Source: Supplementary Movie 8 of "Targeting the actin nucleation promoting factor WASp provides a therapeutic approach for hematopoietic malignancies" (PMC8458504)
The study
The authors test SMC #13, a small molecule picked by computer screening as a candidate binder of WASp, an actin-nucleation-promoting factor found only in blood-lineage cells. They examine its effects on malignant and healthy human blood cells.

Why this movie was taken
It is one of four films of peripheral blood mononuclear cells (PBMCs) from healthy donors, either naive or activated, with vehicle (DMSO) or SMC #13. Here the PBMCs were activated with PMA and ionomycin, treated with 40 µM SMC #13, and plated on a coverslip coated with ICAM-1 and SDF-1α. Single panel, transmitted light (DIC), 20x objective, no fluorescent marker. Coloured lines are the paths of individual cells, tracked automatically with TrackMate in ImageJ; what the different colours mean is not stated. One image every 5 s for 20 min; the printed clock runs from 00:00 to 20:00 (min:s). Scale bar 20 µm.

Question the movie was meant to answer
How do activated PBMCs treated with SMC #13 move on this surface over 20 min, and how far does each cell get from its starting point?

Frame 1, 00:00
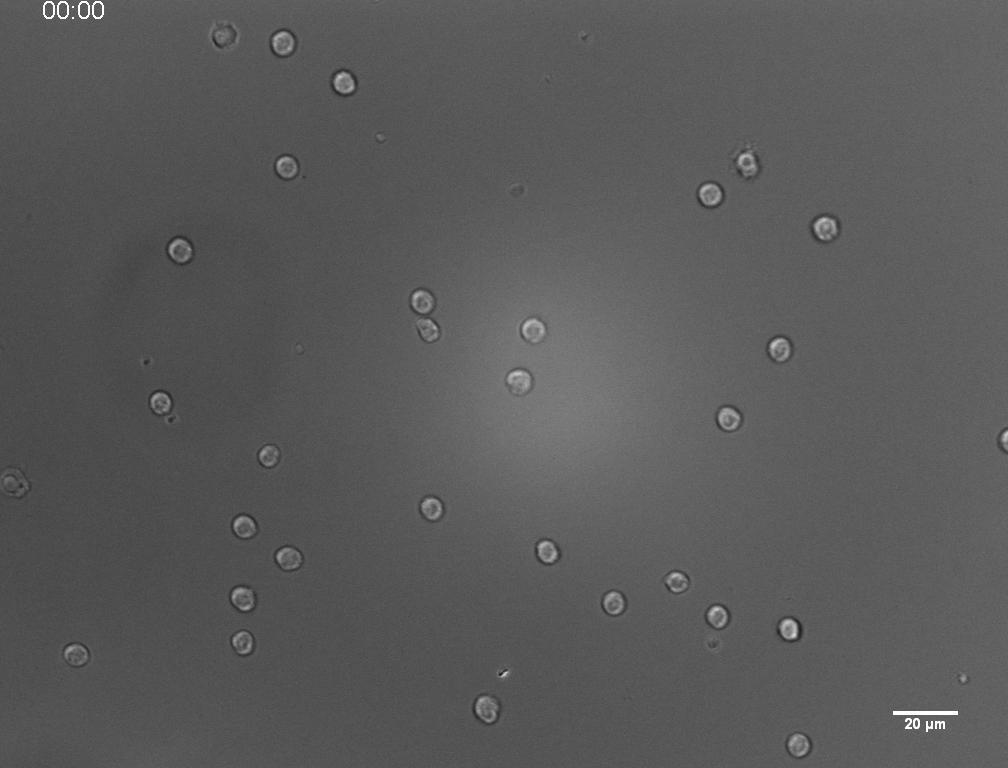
These are mononuclear blood cells, mostly lymphocytes judging by their roughly 8 µm diameter, resting on a coat that imitates a vessel wall. In lymphocytes generally, SDF-1α acts through the receptor CXCR4 to switch the integrin LFA-1 into its high-affinity form. LFA-1 then grips ICAM-1, while Rac- and Cdc42-driven actin assembly pushes out a leading edge and myosin II pulls up the rear. WASp, once released from autoinhibition by Cdc42, drives Arp2/3 to build branched actin, and it also supports integrin clustering. PMA (through protein kinase C) and ionomycin (through calcium) bypass the antigen receptor to activate T cells, and PMA can itself promote LFA-1 adhesion. The film asks how far such cells travel when SMC #13, a candidate WASp binder, is present.

At the start nearly all the cells are round and well separated, with smooth outlines and no front or rear, so few have visibly polarised. This could reflect recent plating, weak adhesion or the drug, and one frame cannot separate these. A few differ: one cell touching a neighbour is slightly angular, and a few have a ragged fringe or a flatter, low-contrast body, which may mean spreading, blebbing or poor health. No tracks exist yet, so motility is still unknown.

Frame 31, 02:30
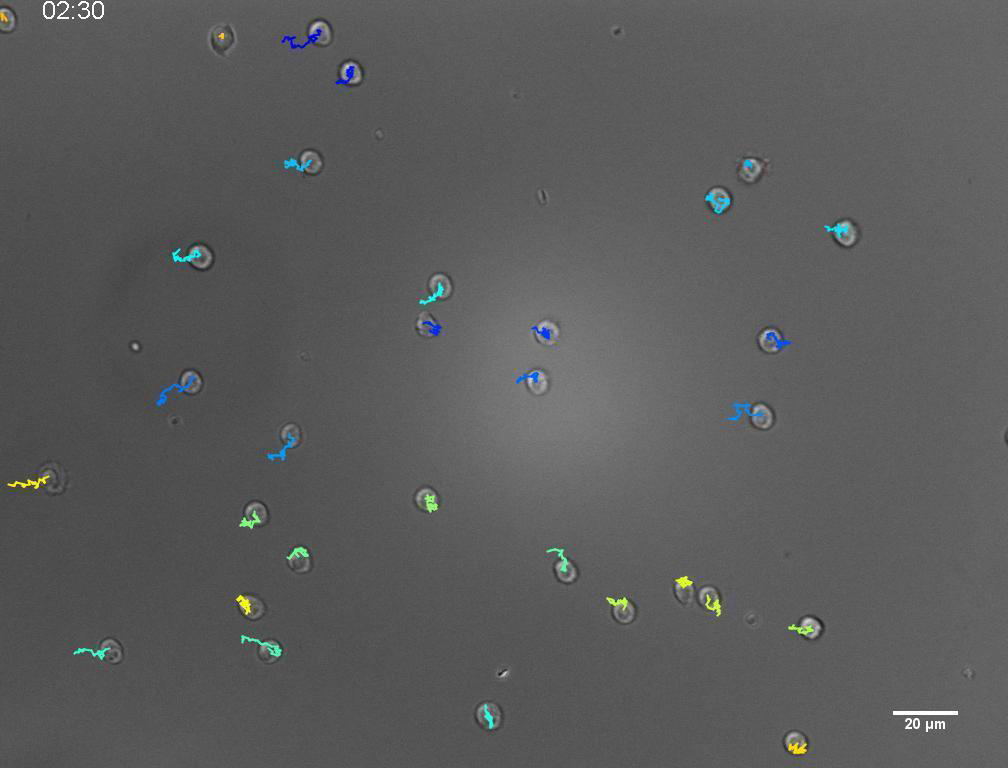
The cells are moving, but most behave as if they barely hold the ICAM-1 coat rather than crawl over it. Over 2.5 min the farthest end up roughly 12 µm from their origin and many only 2 to 8 µm, along jagged paths that keep reversing. Their jitter is about what thermal motion would give a free 8 µm cell near glass. In one study, activated human T cells crawling on ICAM-1 with a front and uropod averaged about 5 µm/min, though only about a fifth of the cells migrated (PMC3428288).

Most displacements share one direction, yet both fringed cells shift only about 2 µm. That argues against simple stage drift and fits gentle fluid flow carrying weakly anchored cells; slow active migration remains possible. The touching pair has separated, and another two have come together, so contacts look incidental.

Two cells reshape: the angular cell of the first pair stays irregular, and one of the new pair tapers into a teardrop from about 00:35. Neither moves more than about 2 µm net, so changing shape does not yet produce travel. Impaired WASp-dependent actin assembly or LFA-1 clustering could explain the lack of crawling, but only the DMSO film can tie it to SMC #13.

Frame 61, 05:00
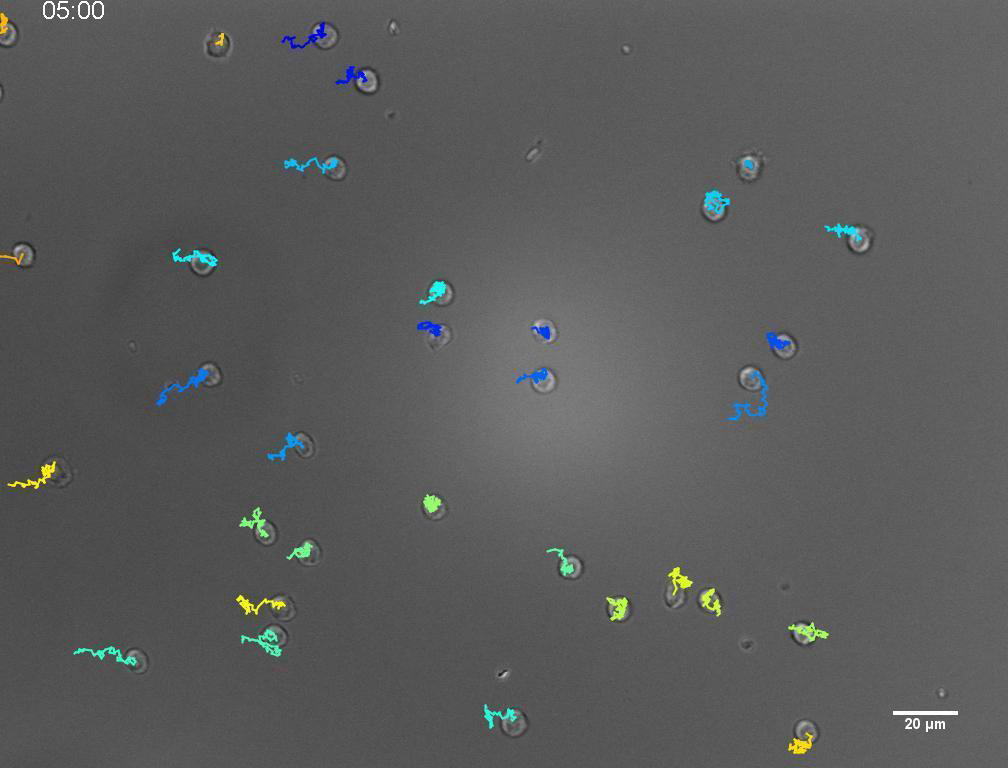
The round cells still behave as one loosely held population, although some stay local while others keep slipping along the coat. Those that remain within about one cell diameter jitter from image to image as freely as the travellers, so random reversals explain their confinement better than a few holding adhesions. The travellers add roughly 6 to 12 µm in 2.5 min, mostly in the same direction as before, and the farthest now lie about 18 µm from their origins. A particle stuck to the glass has not moved, which rules out stage drift. The two fringed cells are the exception: they shift no more than about 2 µm, and the one right of centre jitters far less than the round cells, so these probably do adhere.

One cell does not fit simple flow: beside a neighbour that shifts about 5 µm, it turns and travels about 12 µm roughly at right angles to its first heading. It remains round with no visible uropod, so it may be crawling briefly or may just be an unusually large random step. The low-contrast cell that travelled far earlier adds only about 2 µm.

The touching pair has separated again, so that contact was brief. Its teardrop cell swings its tapered end to the opposite side by 04:15 and moves only about 3 µm, so it has not stabilised a front. Persistent polarity is still missing, which would fit poor WASp-driven actin assembly but does not demonstrate it.

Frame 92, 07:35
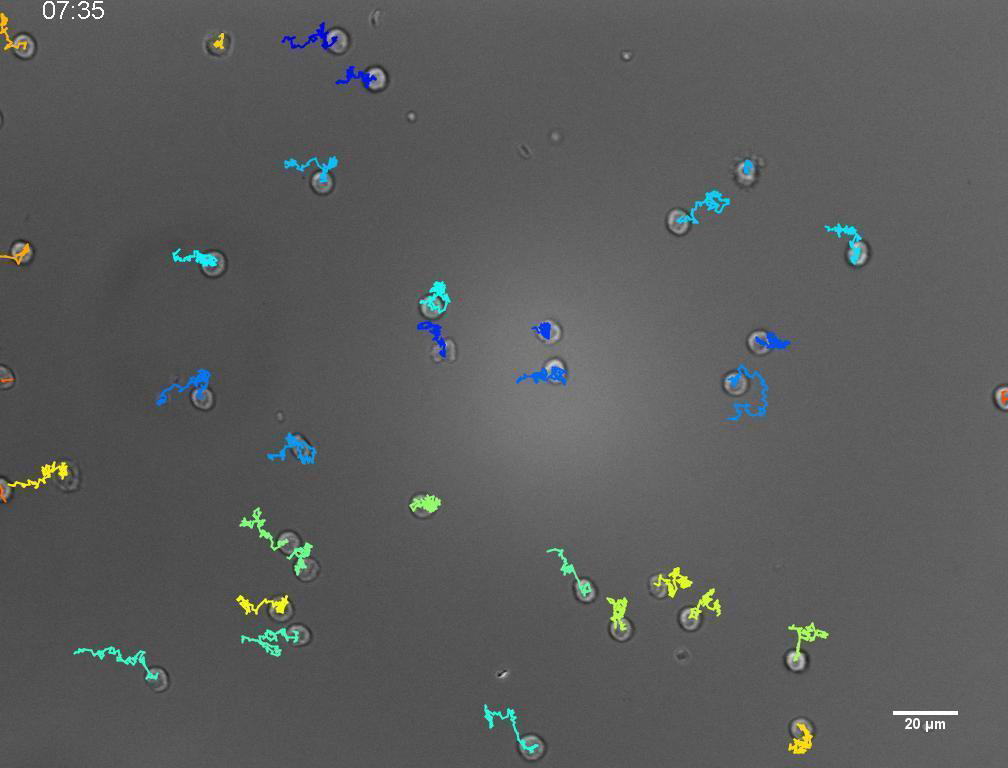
Cells that had stayed local now wander off, as loosely held cells would; they were already jittering as freely as the rest, so no adhesion need have broken. One below the fringed cell right of centre slides about 12 µm, and another near the scale bar goes about 9 µm. If LFA-1 bonds form on these round cells at all, they are probably too few or too brief to restrain them.

The common heading has also changed: many cells veer sideways from their earlier course, and several on the side nearest the scale bar reverse. The cell that turned earlier now drifts with its neighbour, which weakens the case for active crawling. Regional fluid currents explain this better than each cell choosing a direction, although some active motion remains possible. The farthest cell is now about 26 µm from its origin.

Most cells stay round, without a sustained front or uropod. The angular cell that began the film touching a neighbour becomes two-lobed from about 06:15, which could be a bleb, an indented nucleus or a partial shape change. The teardrop cell, by contrast, has rounded up. The low-contrast cell moves only about 3 µm, and both fringed cells no more than about 2 µm, so those two at least still hold.

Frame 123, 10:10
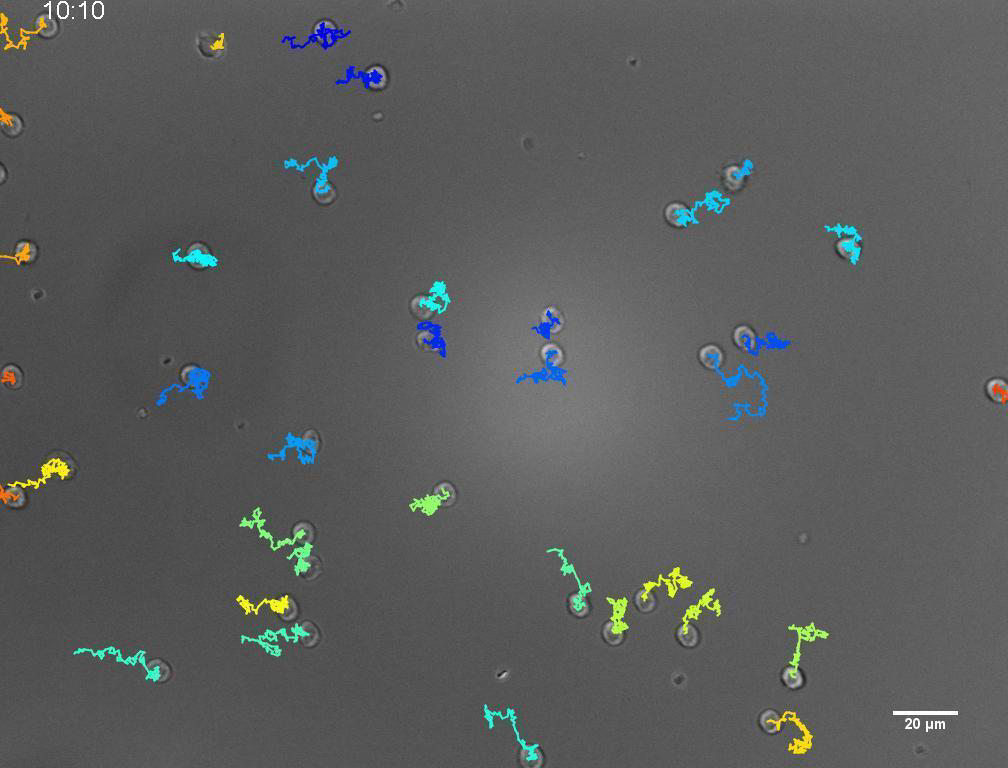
Loosely held cells keep wandering, but much of this travel now retraces earlier ground. The farthest cell stays about 26 µm from its origin, and several others fold back over their paths. For an unanchored 8 µm cell near glass, diffusion alone could produce roughly 3 to 5 µm in 2.5 min, so the typical 3 to 6 µm steps need no motor activity.

Steps of 8 to 12 µm are rarer and may need more, such as local flow or brief active crawling. The cell that turned earlier moves about 11 µm and outpaces its neighbour, and one near the scale bar goes about 10 µm, yet both remain round without a clear uropod. Right of centre, upper cells shift opposite to lower ones, arguing against one uniform current.

A cell below the middle that had stayed within a few micrometres since the start moves off by about 8 µm; it was jittering freely before, so this need not be a failure of grip. The fringed cell right of centre, which had held until now, shifts about 4 µm, so its attachment is loosening. The other fringed cell, beside the uppermost pair, changes outline and shifts about 3 µm, which could be partial spreading or a partial slip.

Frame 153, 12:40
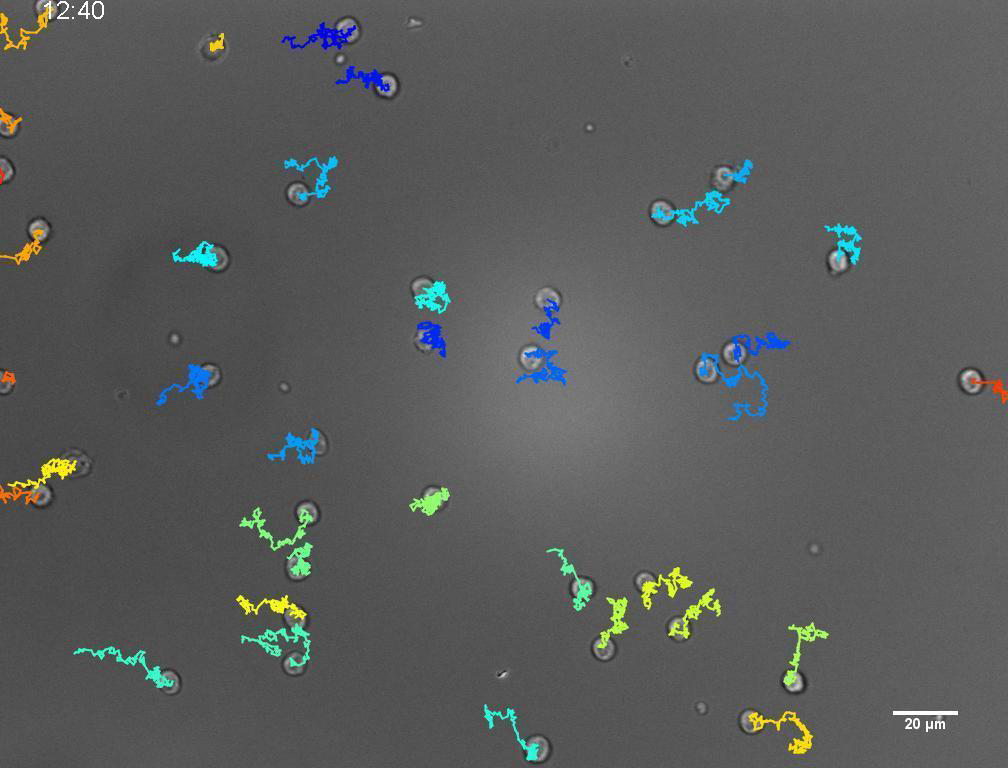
Most cells still behave as loosely anchored passengers, typically shifting 3 to 7 µm, while the farthest edges out to about 31 µm from its origin. Many cells on the side of the fringed cell beside the uppermost pair drift inward, and most on the scale-bar side drift the opposite way, so the two groups converge. A shared pattern like this, with the glass-stuck particle fixed, probably reflects local circulation of the medium rather than chemotaxis.

Two cells stand out, both moving mainly in the second half. One at the field edge, which had jittered in place, slides about 8 µm along a nearly straight path. Another, below the uppermost pair, goes about 8 µm against its neighbours' drift. Brief crawling is possible, but both stay round with no visible uropod.

Neighbours also differ in travel: of two adjacent cells near the middle, one shifts about 5 µm while the other hardly moves. Both jitter freely, so chance can produce that contrast without a difference in grip. The fringed cell beside the uppermost pair stays within about 1 µm, so its earlier shift was not a release; the one right of centre moves about 3 µm more.

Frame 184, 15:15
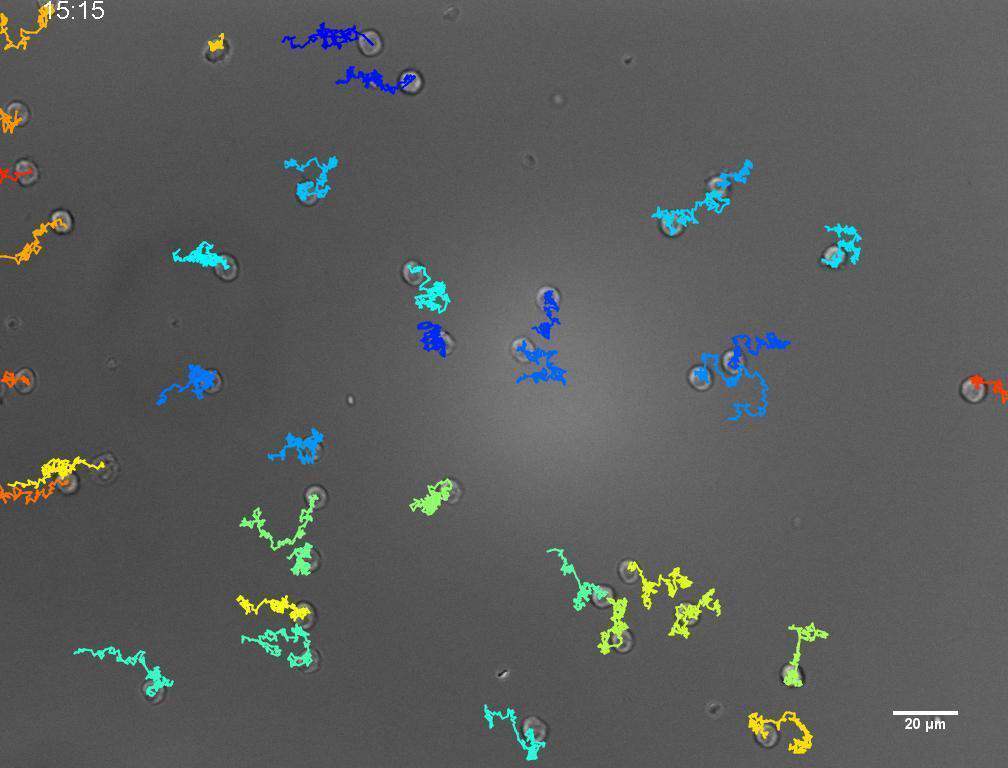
Cells toward the field edge beyond the ragged cell are swept inward together, which fits passive transport better than individual crawling. At least five there, plus the uppermost pair, shift about 6 to 9 µm, with most of the movement after 13:30. A shared onset and heading point to a local current, although a common cue cannot be excluded. The ragged cell stays within about 1 µm while the pair moves, so its anchorage probably resists the same push.

The flat, low-contrast cell at that edge jitters until about 13:30, then slides almost straight for about 9 µm beside a round neighbour doing the same. It is now about 30 µm from its origin, overtaking the previous leader, which doubles back to about 27 µm.

Elsewhere motion is less orderly: two adjacent cells near the middle separate by moving about 6 µm in opposite directions, so flow alone may not explain everything. Most cells still lack a clear front or uropod.

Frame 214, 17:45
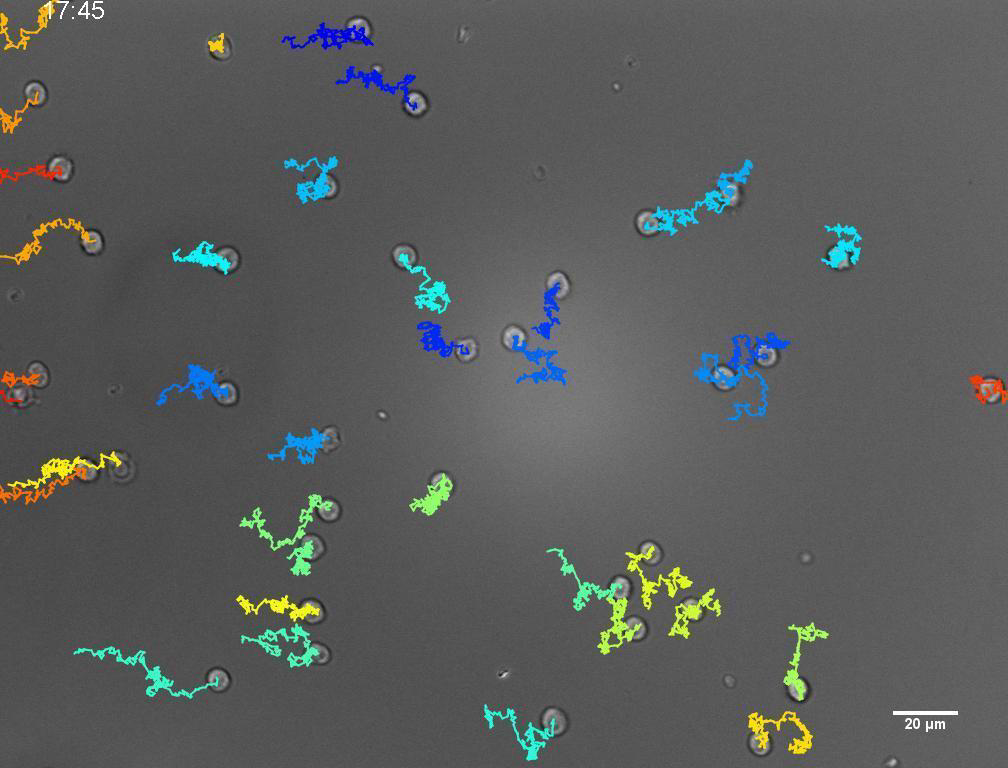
The former leader, low on the field edge beyond the upper fringed cell, breaks out of its folded path and travels about 20 µm inward. It ends about 44 µm from its origin, well ahead of the low-contrast cell (about 34 µm). It goes in bursts: roughly 10 µm before 16:05, about 5 µm more by 17:20, then about 6 µm in the last half minute. An average of 8 µm/min lies within the range of activated T cells crawling on ICAM-1 (mean about 5 µm/min, PMC3428288), so active migration is a real possibility. But the cell stays round without a visible uropod, and two cells along the same edge also move inward by about 11 µm, so a local current remains likely.

The cell that began the film angular, near the middle, stays irregular and pointed until about 17:25 and then rounds up. It shifts about 7 µm, mostly late, so its reshaping may have helped it move, although other cells go as far while round. The upper fringed cell holds. The uppermost pair, which had moved together, now diverges, and right of centre one cell drifts inward as two below it drift outward by 8 to 11 µm. Shared flow alone therefore explains these paths poorly; Brownian motion or brief crawling probably contributes.

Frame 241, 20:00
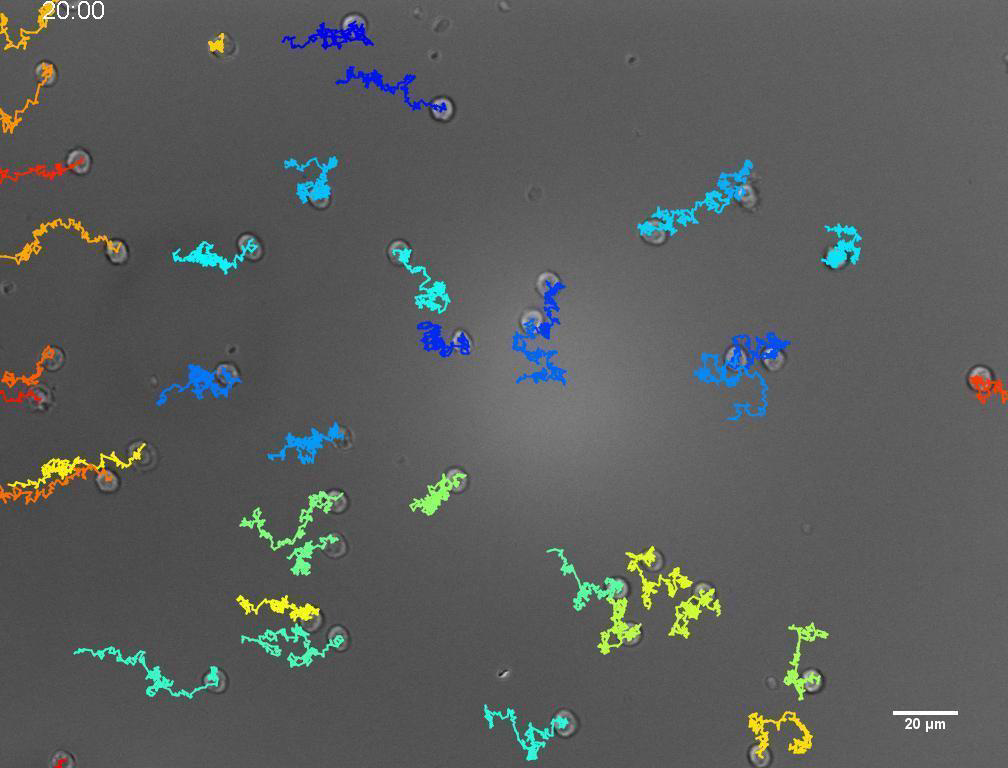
The cells end the film much as they behaved throughout: most stay round and weakly anchored, and none has built a lasting front or uropod. The former leader stalls, ending about 43 µm from its origin, so its burst was not sustained crawling. The low-contrast cell drifts about 7 µm further, to about 40 µm. Its ringed outline suggests it is out of focus, perhaps riding above the coat rather than spread on it.

Many cells on the upper fringed cell's side still move inward by 6 to 8 µm, while that fringed cell stays put. One cell of that side turns irregular and lumpy, which could be blebbing, a change of focus or failing health. Near the middle, one cell approaches its neighbour by about 8 µm without touching, so flow alone still does not explain everything.

Most tracked cells finish roughly 10 to 30 µm away, or 0.5 to 1.5 µm/min net, which a weak shared drift plus random jitter could produce. One cell that had wandered about 16 µm away is back within 3 µm of its start. Weakened WASp-dependent actin or integrin function would fit, but these cells alone cannot separate that from incomplete activation, poor adhesion or toxicity; the DMSO film is needed.

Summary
Lymphocytes normally crawl on this coat when SDF-1α, through CXCR4, activates LFA-1 to grip ICAM-1, while actin assembly, partly WASp-driven, pushes a front. Here the activated, SMC #13-treated blood cells never visibly established that cycle. They began round at 00:00 and showed no lasting front or uropod through 20:00. The round cells jittered throughout by about what thermal motion gives a free 8 µm cell near glass (roughly 0.04 to 0.05 µm²/s), whether they stayed local or travelled, so they look unanchored rather than tethered and then released. A weak shared drift added to this: one heading until 05:00, a change of heading by 07:35, little net drift around 10:10, and a renewed inward drift from one field edge after about 13:30. The longest-travelled cell covered about 20 µm in bursts by 17:45 and stalled.

A fixed particle on the glass excludes stage drift. Brownian motion and local flow probably explain most paths, although brief crawling remains possible. Two fringed cells were restrained: the one beside the uppermost pair throughout, and the one right of centre until about 07:35, after which it slipped. Two cells changed shape, one into a teardrop until about 06:00 and one irregular until about 17:25, but neither went far while doing so.

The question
The movie answers the descriptive question largely, but its cause only partly. The cells move in jagged, reversing paths, with occasional straighter runs. From first tracked position to 20:00, most end roughly 10 to 30 µm away (median about 18 µm). The best anchored ends about 3 µm away, as does one free cell that wandered back, and the two farthest about 40 to 44 µm. Comparing 00:00 with 20:00 shows these distances, while 05:00, 10:10 and 15:15 show the reversals. Cells entering late have shorter records, so their distances are not directly comparable.

The activated DMSO film does not settle the drug effect. Its cells travel much farther, most of those followed for the full 20 min ending about 65 to 135 µm away, nearly all on one heading at about 5 µm/min. But they too are round without visible uropods and jitter by the same amount, and small drifting particles there move with nearly the same speed and heading. That transport is therefore probably flow, and the difference between films cannot be read as lost crawling until flow is matched or subtracted. A viability check would help exclude toxicity.

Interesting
1. Cells accumulate from one edge. Several enter after 00:00, and one travels about 36 µm inward by 20:00, while some cells on the opposite side also move inward. Local circulation is likely (moderate confidence); a chemotactic cue is less likely. Fixed cells or inert beads on the same coat would reveal passive transport, and could be used to correct the tracks in both films.

2. Anchorage differs sharply between the fringed and the round cells. The fringed cell beside the uppermost pair changes outline in place while those neighbours move. It could be strongly adherent, a monocyte or dying (low confidence in any one). CD3/CD14 labelling, a viability dye, LFA-1 staining and controlled shear could separate these.

3. Contacts do not last: the pair touching at 00:00 is apart by 02:30, and a pair touching at 02:30 is apart by 05:00. PMA commonly makes lymphocytes cluster through LFA-1 and ICAM-1, so weak integrin function is possible, but low density and a short film also fit (low confidence). Denser cultures with DMSO, SMC #13 or LFA-1 blockade, plus WASp-deficient cells, would test this.

